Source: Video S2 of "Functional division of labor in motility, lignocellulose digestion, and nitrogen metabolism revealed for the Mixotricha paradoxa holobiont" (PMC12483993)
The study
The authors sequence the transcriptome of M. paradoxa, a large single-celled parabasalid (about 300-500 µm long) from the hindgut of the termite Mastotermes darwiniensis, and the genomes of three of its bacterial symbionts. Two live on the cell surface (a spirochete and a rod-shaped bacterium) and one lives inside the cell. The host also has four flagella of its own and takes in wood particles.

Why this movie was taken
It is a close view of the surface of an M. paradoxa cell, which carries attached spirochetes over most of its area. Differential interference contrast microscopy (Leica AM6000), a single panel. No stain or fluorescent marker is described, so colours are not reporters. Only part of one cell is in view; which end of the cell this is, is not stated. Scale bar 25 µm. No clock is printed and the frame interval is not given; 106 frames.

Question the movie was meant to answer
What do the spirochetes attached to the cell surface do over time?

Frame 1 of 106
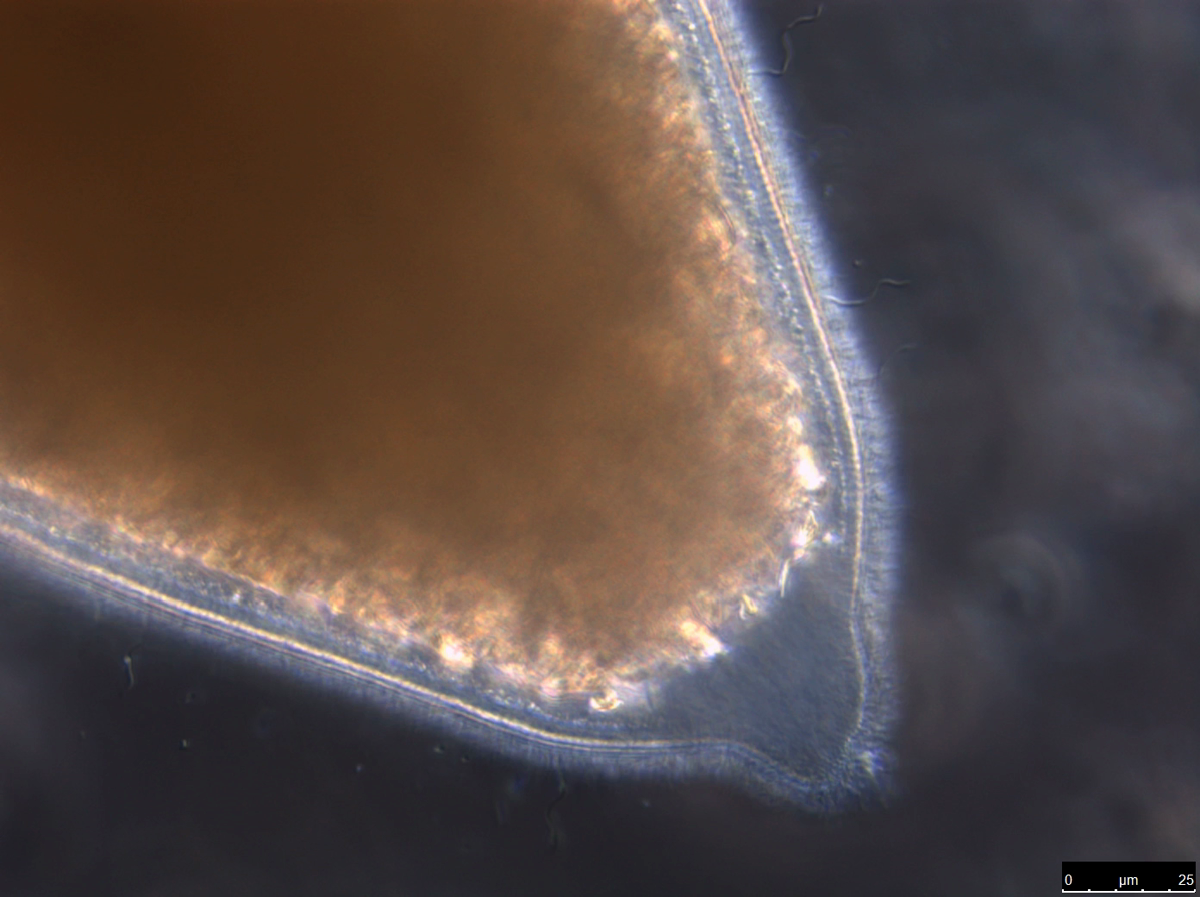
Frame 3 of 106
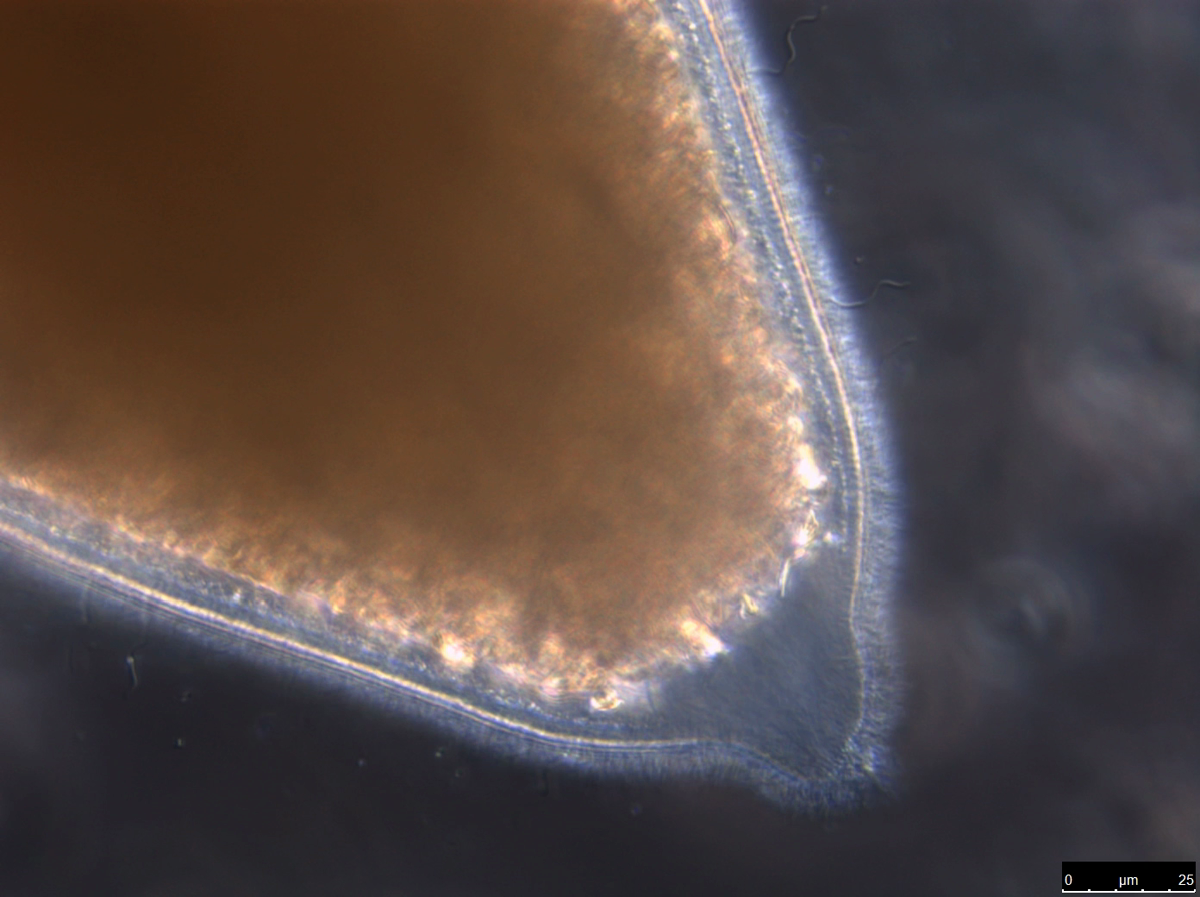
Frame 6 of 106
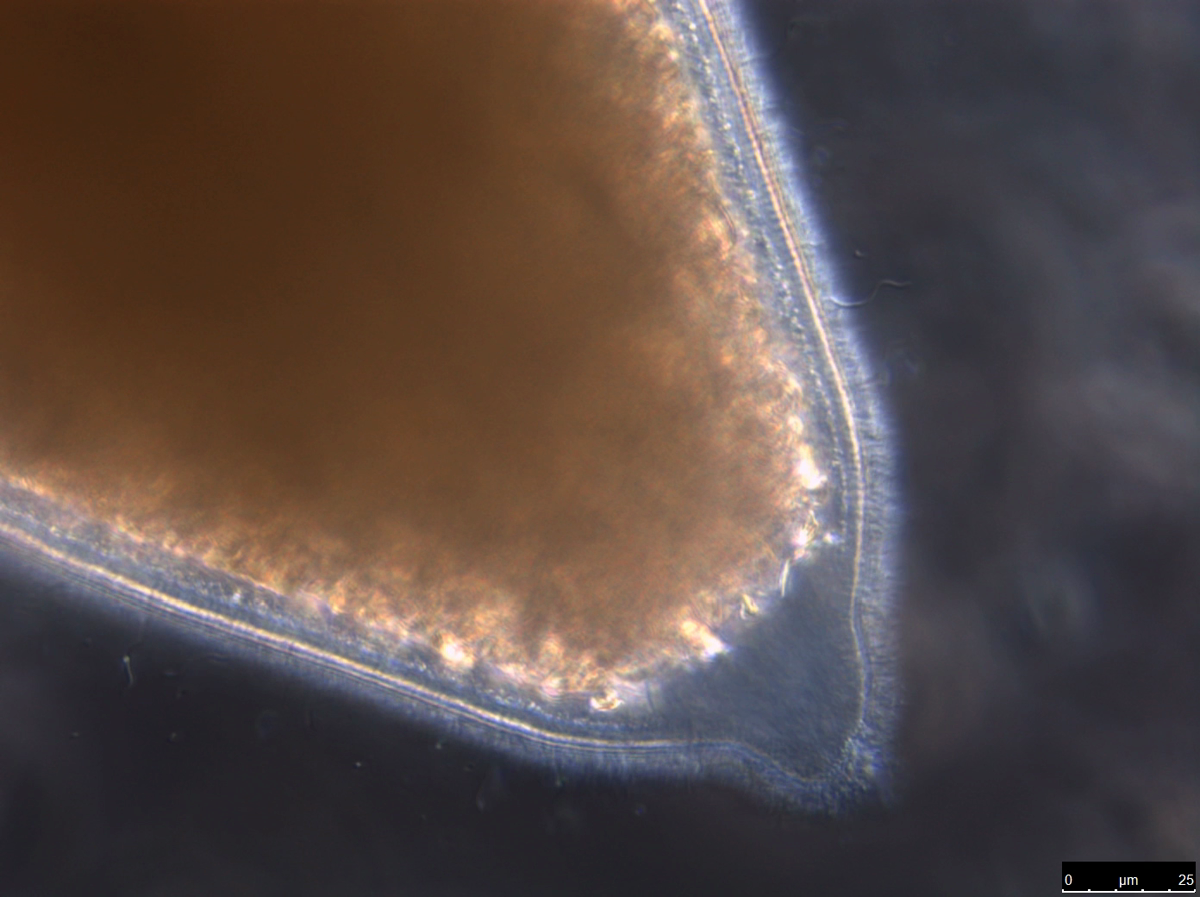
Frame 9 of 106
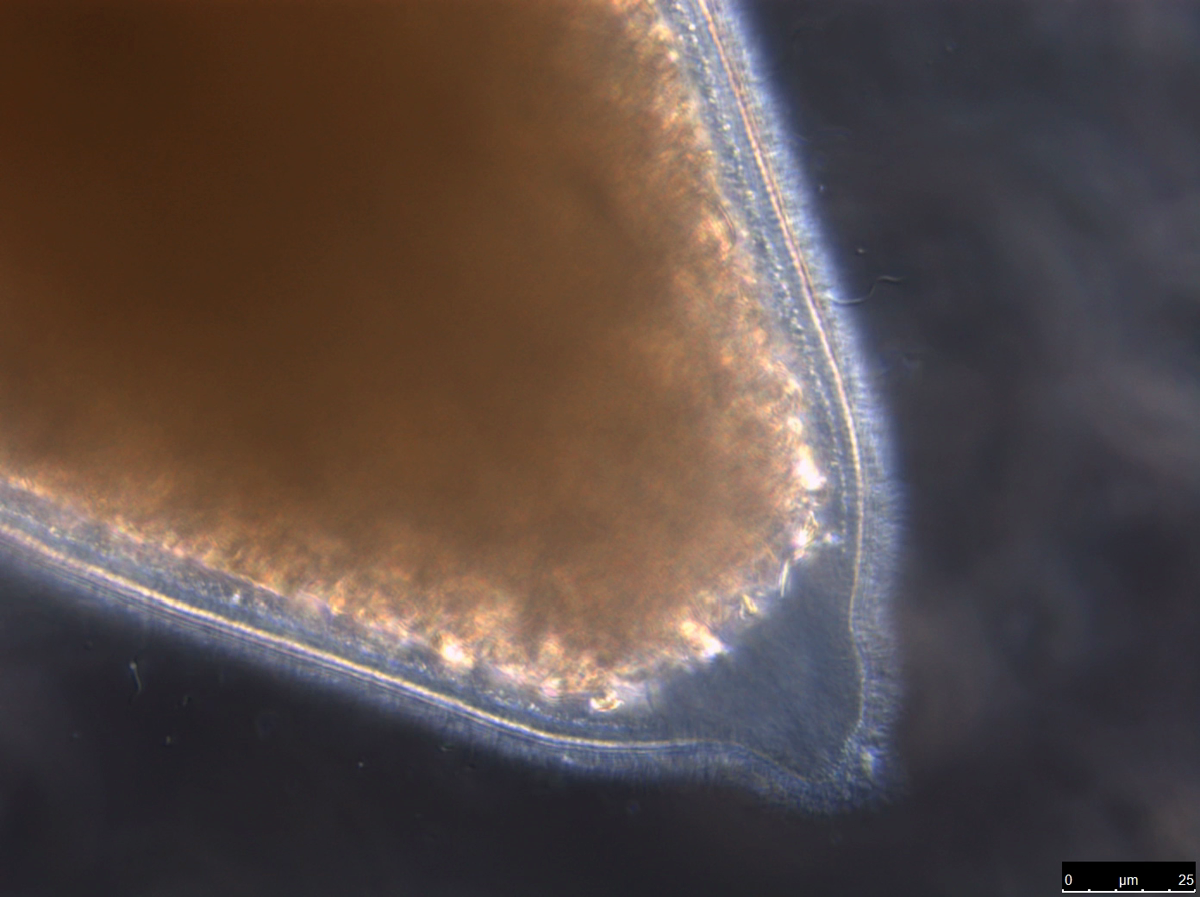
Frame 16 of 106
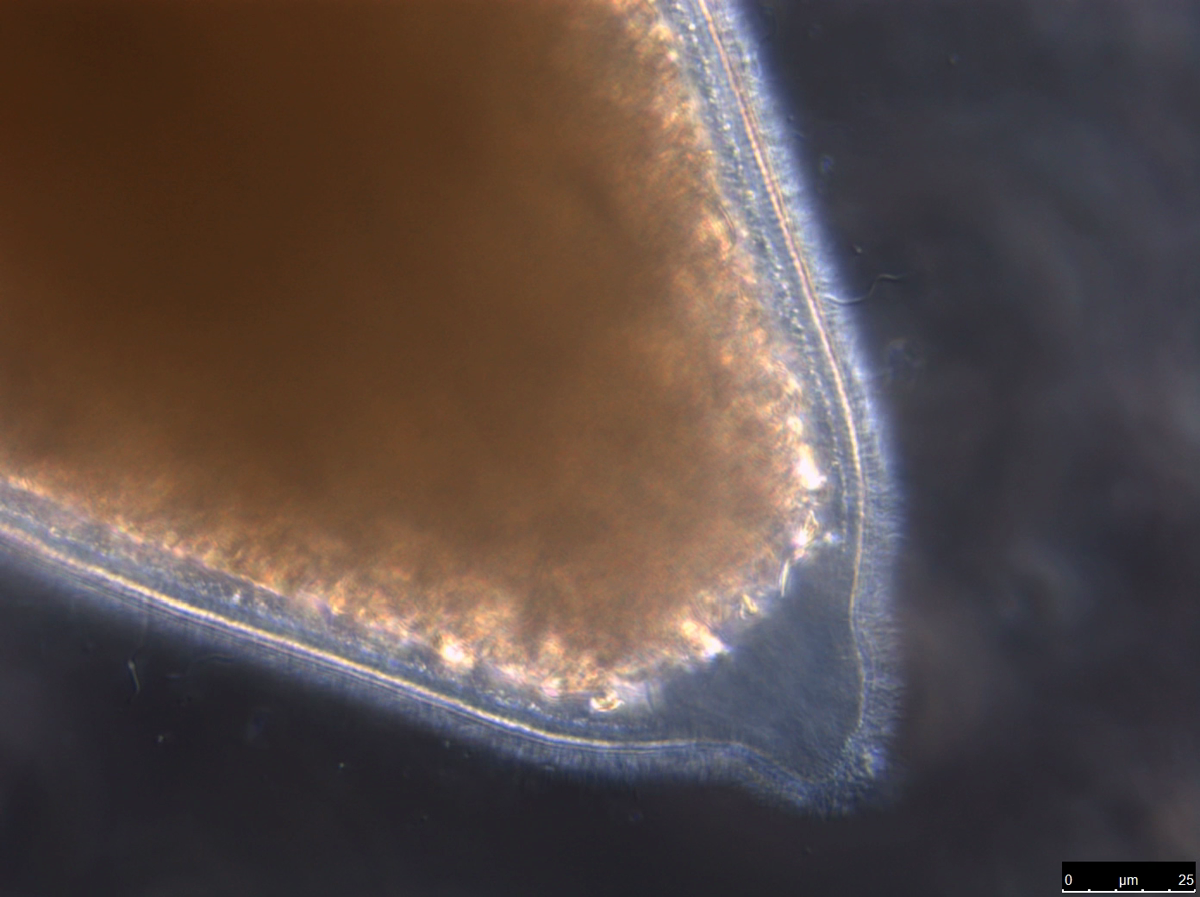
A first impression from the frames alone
Short attached spirochetes pass waves of bending away from the tip, in mirror image on the two flanks. Seen: the light and dark pattern of the fringe steps away from the tip over a cortex that does not move. The pattern repeats about every 6-7 frames with crests about 4-6 µm apart (per-frame viewing, notes). It is clear on the flank with the long cells and weaker on the other. Picture drift cannot produce opposite directions on two flanks. Known: fluid coupling can synchronise neighbouring oscillators. Inference: a shared direction on both flanks needs something that breaks symmetry along the host axis, such as tilted attachment sites, a polarised cortex or a pacemaker zone at the tip. Fluid coupling alone explains order but not why both flanks choose the same end.

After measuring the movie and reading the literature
Bacterial coat waves run backward on both flanks
In one filmed cell, the coat of bacteria on a termite-gut protist passes bending waves away from the coated tip along both sides; the waves were already known, and the movie does not show what sets their direction.

What is missing comes first. The frame rate is unknown, the only other movie cannot test the finding, everything rests on one cell, and no cause was tested.

Mixotricha paradoxa is a large termite-gut protist that swims with a coat of attached spirochetes rather than its own flagella. The first reader saw bending waves leaving the coated tip in mirror image on both flanks. I straightened each flank along the host cortex and made kymographs of the coat.

The direction is real in this cell. All 13 flank segments carried more motion away from the tip than shuffled frames would give (z 2.9-10.5). Of 95 small space-time tiles, 63 were individually significant away from the tip (37/45 right, 26/50 left), none toward it, and six left tiles were slightly negative. Drift is under one pixel.

The waves are not equally ordered everywhere. Repetition at the 6-7 frame cycle is clear only within about 61 µm of the tip on the right and 76 µm on the left. Further back the direction persists but sustained waves do not. On the right, image contrast stays high where the order is lost, so focus alone does not explain it. Wavelength falls from about 7-8 to 4-6 µm. Outer coat lags inner coat by about a frame, so bends also run from attached base to free end, though this is unclear in the outermost strips.

Aliasing remains possible. Thinning the frames weakened and then reversed the direction on most of the right flank, as expected for a 6-7 frame cycle, but gave mixed results on the left.

The tip is probably the front: it is coated and wood-free, and the paper places the bare area at the rear. Video S1 showed one cell moving with its bare-looking end trailing, but its coat gave no usable wave signal.

The reader argued that a shared direction needs something polarised along the host axis. The paper already offers a candidate: brackets with the main spirochete on their anterior side. That these set the direction is inference. Tilt, cortical control and a pacemaker are untested.

The paper also says that locomotory waves drive the host and that earlier work tied synchronised waves to contact between neighbours. Volvox shows similar front-to-back waves, and a model shows one-sided coupling can seed order at an edge.

Verdict: known behaviour, correctly seen. What I did not find in print is the measured direction and the loss of order toward the rear, in one cell, with the 1964 study unread.

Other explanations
1. Drift or cell motion: rejected; <1 px drift, and the flanks move in different image directions.
2. Aliasing (true waves reversed at ~0.85 cycles/frame): about 10%, cannot be excluded without the frame rate. Thinning frames keeps the sign at every 2nd and 3rd frame on both flanks. On the right it is near zero or mixed at every 4th and reversed at every 6th, though the two rear segments stay positive at every 5th; on the left it is weak and mixed from every 4th on. This shows self-consistency only, mainly on the right.
3. No coordination between cells, just single-cell bending waves on backward-leaning cells: about 20% overall. Open beyond ~60-75 µm, where no sustained periodicity is seen. Unlikely near the tip, where autocorrelation stripes span more than 15 µm. Phase between identified neighbours was not measured.
4. Passive dragging by steady flow: about 5%; does not give a 6-7 frame cycle in attached cells.
5. Pacemaker or edge-seeded order at the tip: about 10-15%. For: order is confined to the tip-side region, and on the right contrast does not explain it. Against: coat depth and cell spacing also change along the flank, and fluid coupling alone can seed order at an edge (PMC10556628).

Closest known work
Nearest opened: PMC12483993, the source paper. Same: same movie, locomotory and synchronised waves, anterior-side attachment. Left as new: the measured shared direction on two flanks and the loss of sustained order beyond ~60-75 µm, in one cell.
PMC4528573, Volvox (opened at passages): front-to-back waves in all 60 colonies, from fluid coupling without cell-cell links, with phase defects and position-dependent frequency. Same kind of order; eukaryotic flagella.
PMC10556628 (opened at passages): model where tilted orbits make fluid coupling one-sided and order starts at an edge. Theory only.
PMC13067680 (opened at passages): credits the small attached spirochete with host motility, citing Cleveland & Grimstone 1964; no wave data in passages read.
PMC7225975 (opened at passages): spirochete wave mechanics; no Mixotricha passage returned.
Not opened (not found in the searches): Cleveland & Grimstone 1964, Wenzel et al. 2003. From memory, a lead only, the 1964 paper describes coordinated undulations and may state direction.

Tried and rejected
My first version put the ordered zone at ~30 µm; that was a scale error, and non-overlapping windows give ~61 µm (right) and ~76 µm (left). Video S1: registering to the cell outline gave strong spurious slopes toward the leading end; after cortex registration the coat gave no consistent sign, and only outer water and debris moved tailward. S1 has 190 near-duplicate frames, rotation and no known scale, so its null is not counted; S2 blurred to ~0.95 µm/px still gave DI +0.32 to +0.60, so pixel size alone should not hide the waves. The narrow filter in a check put peak wavelengths at its 64-px edge; dropped for a check. Phase relation between flanks and between neighbouring cells was not measured. Searches found no other primary paper on wave direction.

